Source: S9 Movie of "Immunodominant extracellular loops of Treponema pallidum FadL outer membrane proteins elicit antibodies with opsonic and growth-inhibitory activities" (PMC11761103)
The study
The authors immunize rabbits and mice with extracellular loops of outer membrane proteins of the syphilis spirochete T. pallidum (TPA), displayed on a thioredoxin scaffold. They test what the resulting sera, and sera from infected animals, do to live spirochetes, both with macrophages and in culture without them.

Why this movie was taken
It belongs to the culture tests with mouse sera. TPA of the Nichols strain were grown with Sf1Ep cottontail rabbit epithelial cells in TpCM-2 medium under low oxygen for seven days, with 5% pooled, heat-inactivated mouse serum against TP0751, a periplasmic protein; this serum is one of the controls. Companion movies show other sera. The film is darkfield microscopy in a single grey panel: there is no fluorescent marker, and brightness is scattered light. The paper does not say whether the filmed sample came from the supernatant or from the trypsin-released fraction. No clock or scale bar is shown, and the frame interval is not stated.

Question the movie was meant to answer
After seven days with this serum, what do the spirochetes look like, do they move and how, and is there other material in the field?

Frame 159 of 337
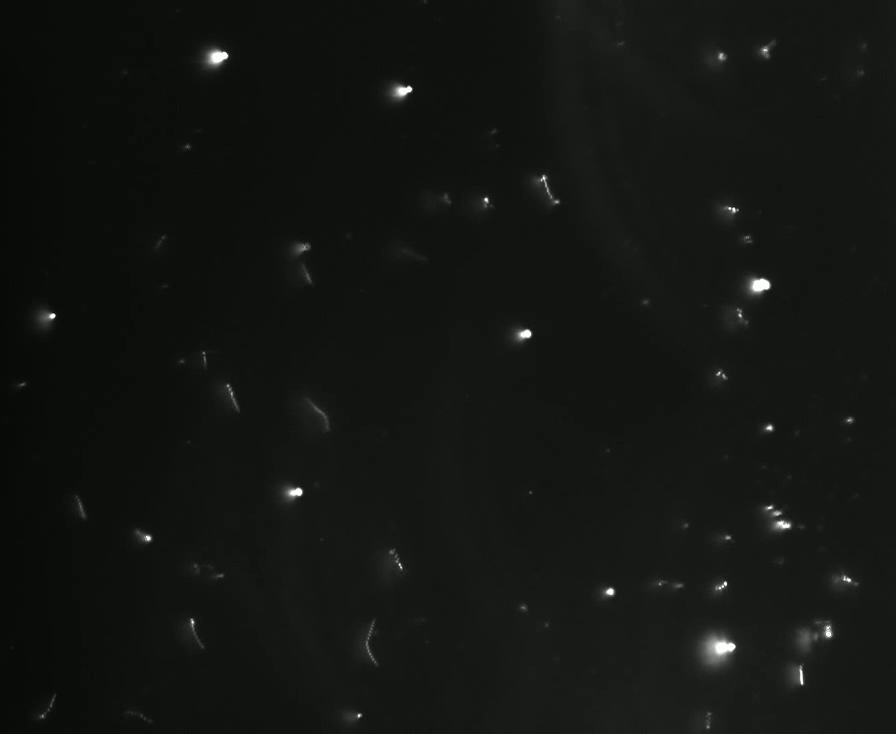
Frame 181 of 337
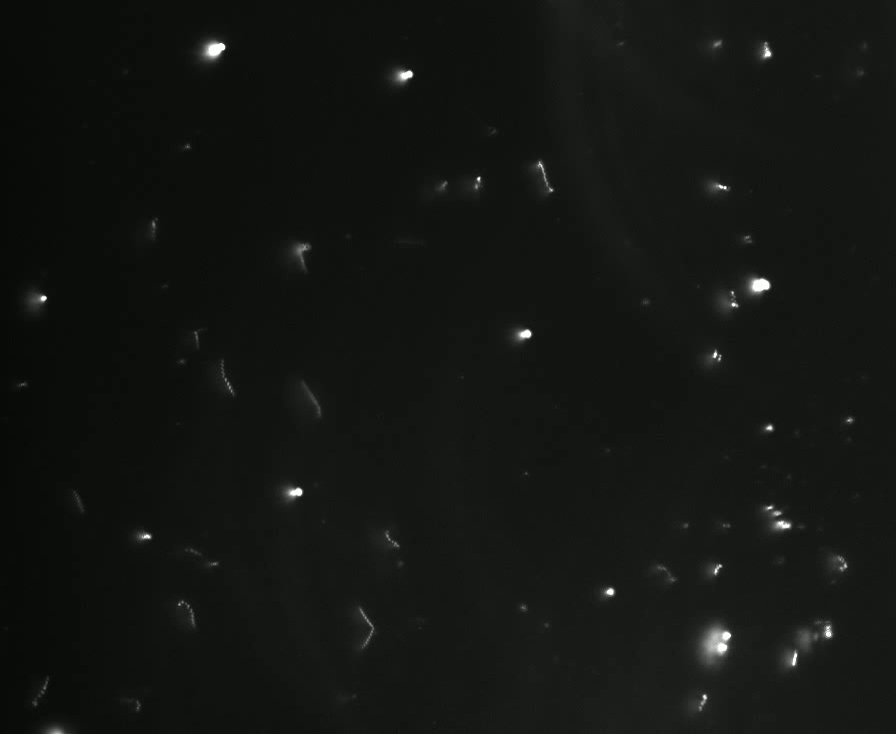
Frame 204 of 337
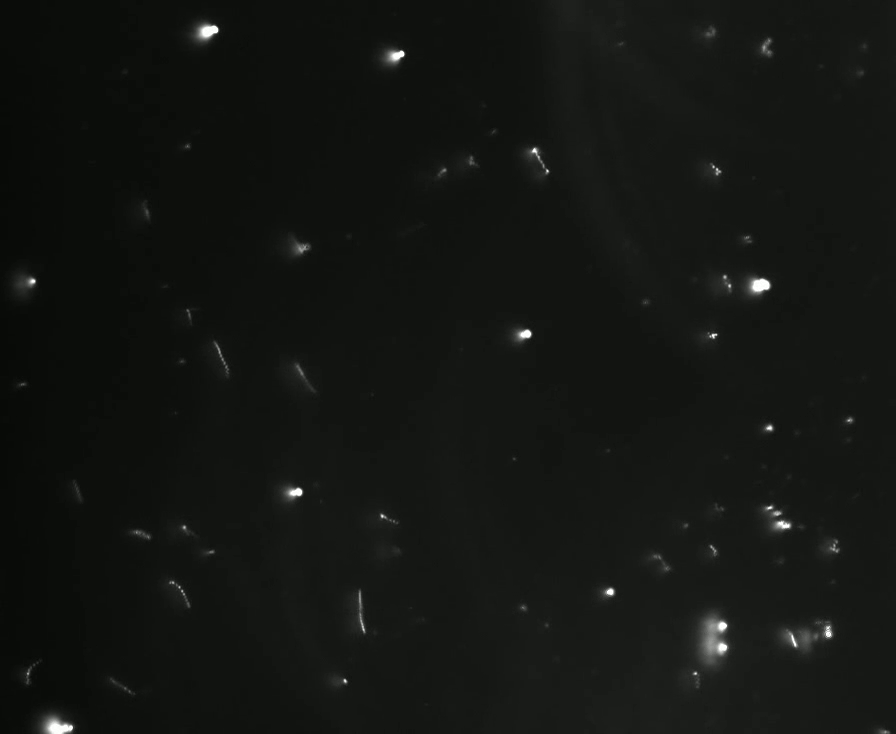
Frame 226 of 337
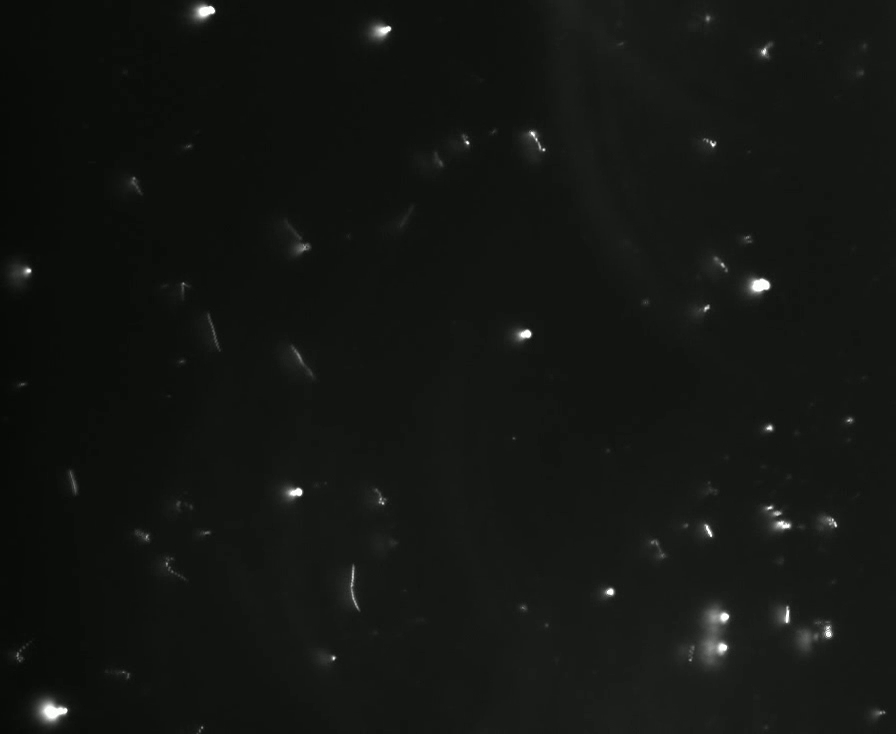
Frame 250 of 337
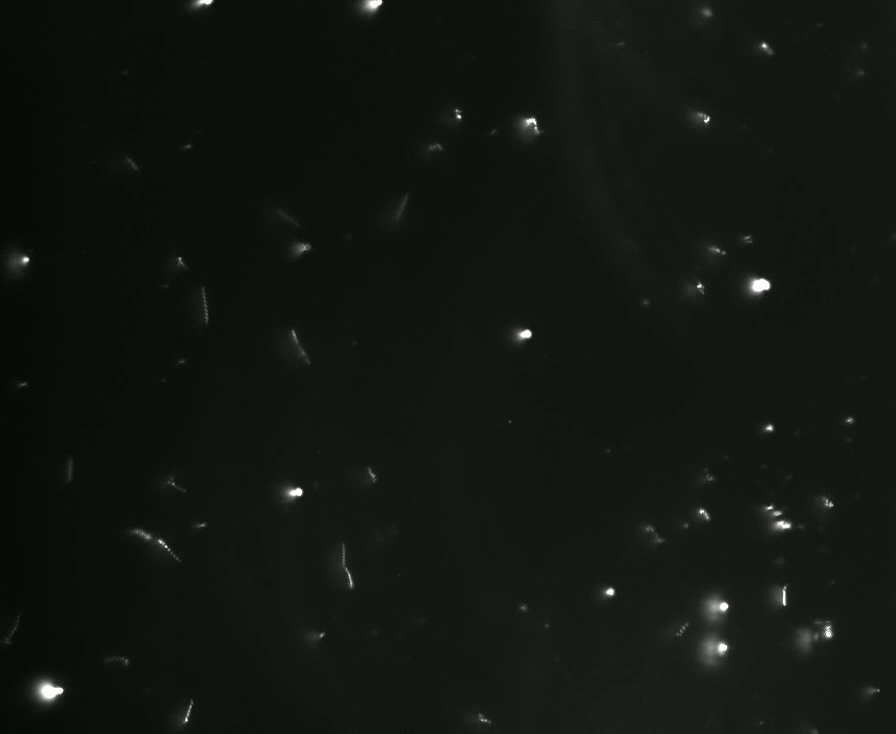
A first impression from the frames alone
One drifting treponeme alternates between a smooth line and a beaded zigzag. Seen: the cell looks like a smooth line at about frames 164-173, 193, 212 and 260. It looks beaded or zigzag at about 159, 181-183, 202 and 241-250, with roughly the same length and direction. The notes only record that turns persist. A rigid true helix should look similar at every roll angle. Three explanations seem possible (inference): (a) the body is a flattened, nearly planar wave that rolls and is seen face-on then edge-on; (b) the helical wave runs fast enough to blur within an exposure, so smooth means running and beaded means paused; (c) small focus changes. Under (a) or (b) this would be a motility readout without net swimming, independent of the ambiguous kinks and hooks.

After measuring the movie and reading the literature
Syphilis spirochete alternates between smooth and beaded
In one filmed syphilis bacterium the body alternates between a smooth line and a beaded zigzag while small beads travel along it and reverse, probably because a wave runs along the turning body at changing speed, whereas beads stayed almost still in three cells from two films with growth-inhibiting antibodies.

The decisive test is missing: the film states neither exposure nor frame interval and has no focus stack, so whether the smooth look is motion blur remains untested. What can be seen is clear. One treponeme on the left margin, followed from frame 150 to 337, is sometimes a smooth bright line and sometimes beads or a zigzag, at nearly unchanged length and direction. It changes within one to three frames, on top of longer beaded and smooth epochs, and one half can be smooth while the other is beaded.

Focus is an unlikely cause. The smooth line is narrower and brighter than the beaded one, undisturbed debris does not blur with it, and the halves differ within one frame. The video's keyframe cycle leaves no mark on bead contrast.

Along the straightened body, the beads, about 4.4 pixels apart, travel and reverse. Of 100 overlapping half-cell windows 24 were coherent, and all 24 were moving; the other 76 resolved no wave. Eight window centres with slow waves were beaded and eight with apparently fast waves smooth, but these come from about five epochs, and the fast rates lie near the sampling limit. Travel argues against a rigid planar wave merely seen face-on and edge-on. It fits a partly helical wave on a rolling body, running at changing speed; that cause is inferred, at about 0.5. The cell also drifted faster when smooth, a link chosen after looking, in a drifting field.

Other films support this with exceptions. Beads mostly stayed put in three of three cells under immune rabbit or anti-BamA serum (134 of 143 coherent windows), films in which the authors describe lost motility. They moved in three of five cells in other control films; S2 b was mostly stationary (36 of 39) and one cell was unresolved. Control serum therefore does not guarantee moving beads. A stricter phase test was weak in moving cells, with mixed speed-amplitude correlations. Two of the three stilled cells also change contrast with their angle in the field, so one-sided darkfield contributes and may be the main cause (about 0.25). Opposed waves in the two halves failed the test.

The source paper describes motility in words; Fig 6 and S3 Table give counts and attachment. The nearest paper opened, PMC6020297, already shows helical and planar regions in darkfield in this strain, and rolling is the accepted way spirochetes swim. What is left as new is modest: watching the switch and the bead travel within one cell. A fast camera with a focus stack would separate blur from tilt.

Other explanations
(a) Rigid planar flat wave rolling, face-on then edge-on: about 0.15 as main cause. For: planar regions are described in this strain; brightness fluctuates quickly. Against: a purely planar rigid wave has fixed nodes, but beads travel in 24 of 24 coherent windows of cell A. A partly planar wave, or one whose plane twists, is not excluded.
(b2) Local tilt/orientation under one-sided darkfield: about 0.25 as main cause, and a likely contributor. For: objects have a one-sided haze; 2 of 3 inhibitory-serum cells also change contrast with in-plane angle (R2 0.74 S1 a, 0.50 S5; 0.06 S1 b), and cell A itself gives 0.45, S8 0.43. Against: in S1 and S5 it is slow and beads mostly stay in place.
(c) Focus: about 0.04. Against: smooth is narrower and brighter (48 vs 40), the reverse of defocus; halves differ in one frame; sharpness of two undisturbed debris spots correlates weakly with contrast (-0.22, -0.01; -0.43 and 0.10 smoothed). The smoothed -0.43 means debris was, if anything, sharper when the cell was smooth.
(d) Compression or shuffled frames: about 0.01.
(e) Passive rolling in flow: about 0.05; three drifting inhibitory-serum cells mostly do not do it.

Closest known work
Nearest: PMC6020297 (opened by passages). Cultured Nichols T. pallidum in darkfield shows vigorous motility and regions of helical and planar (flat-wave) morphology (Fig 6A, text and legend read). Same: species, strain, culture, microscopy, wave shapes. Left as new: switching within one cell, bead travel and reversal, and comparison with stilled cells. It cites Izard 2009 (T. pallidum cryo-ET) and Goldstein 1994 (planar waves in B. burgdorferi); neither was opened.
PMC7225975 (opened by passages): review; spirochetes swim by rolling or undulation, with speed tied to rotation rate or wave frequency. Same: mechanism. Differs: no such film of T. pallidum in the passages read.
PMC12413778 (opened): phase-contrast video; vigorous rotation and spiral forms become flattened and wavy over hours as motility falls. Differs: hours, not frames; no measurement in the passages read.
PMC13720188 (opened): crawling, undulating motion and reversals on host cells, qualitative.
PMC12808356 (opened by passages): same type of sera; no wave analysis in the passages read.

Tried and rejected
- Opposite wave directions in the two halves, suggested by kymograph chevrons: 0 opposite, 4 same in cell A; 1 opposite in all cells (S2 a).
- Stricter phase test: 6 of 60 coherent windows in cell A, nearly all in S1 and S5; mixed amplitude-speed correlations.
- A regular flicker period: none stable.
- Contrast against frame-to-frame turning: weak (rho 0.15). Half brightness against half contrast in cell A: weak (r = -0.17).
- Cell B in S9: alternation visible, little resolvable travel (7 of 132 windows coherent, 5 moving).
- Two of four focus references in a check were crossed by moving objects and dropped.
- S7 a too blurred. S8 a lost after about frame 185, so its correlation in a check (0.91) is not used; S2 a is longer than the cropped window.
- First seeds in a check were misplaced; redone in a check.

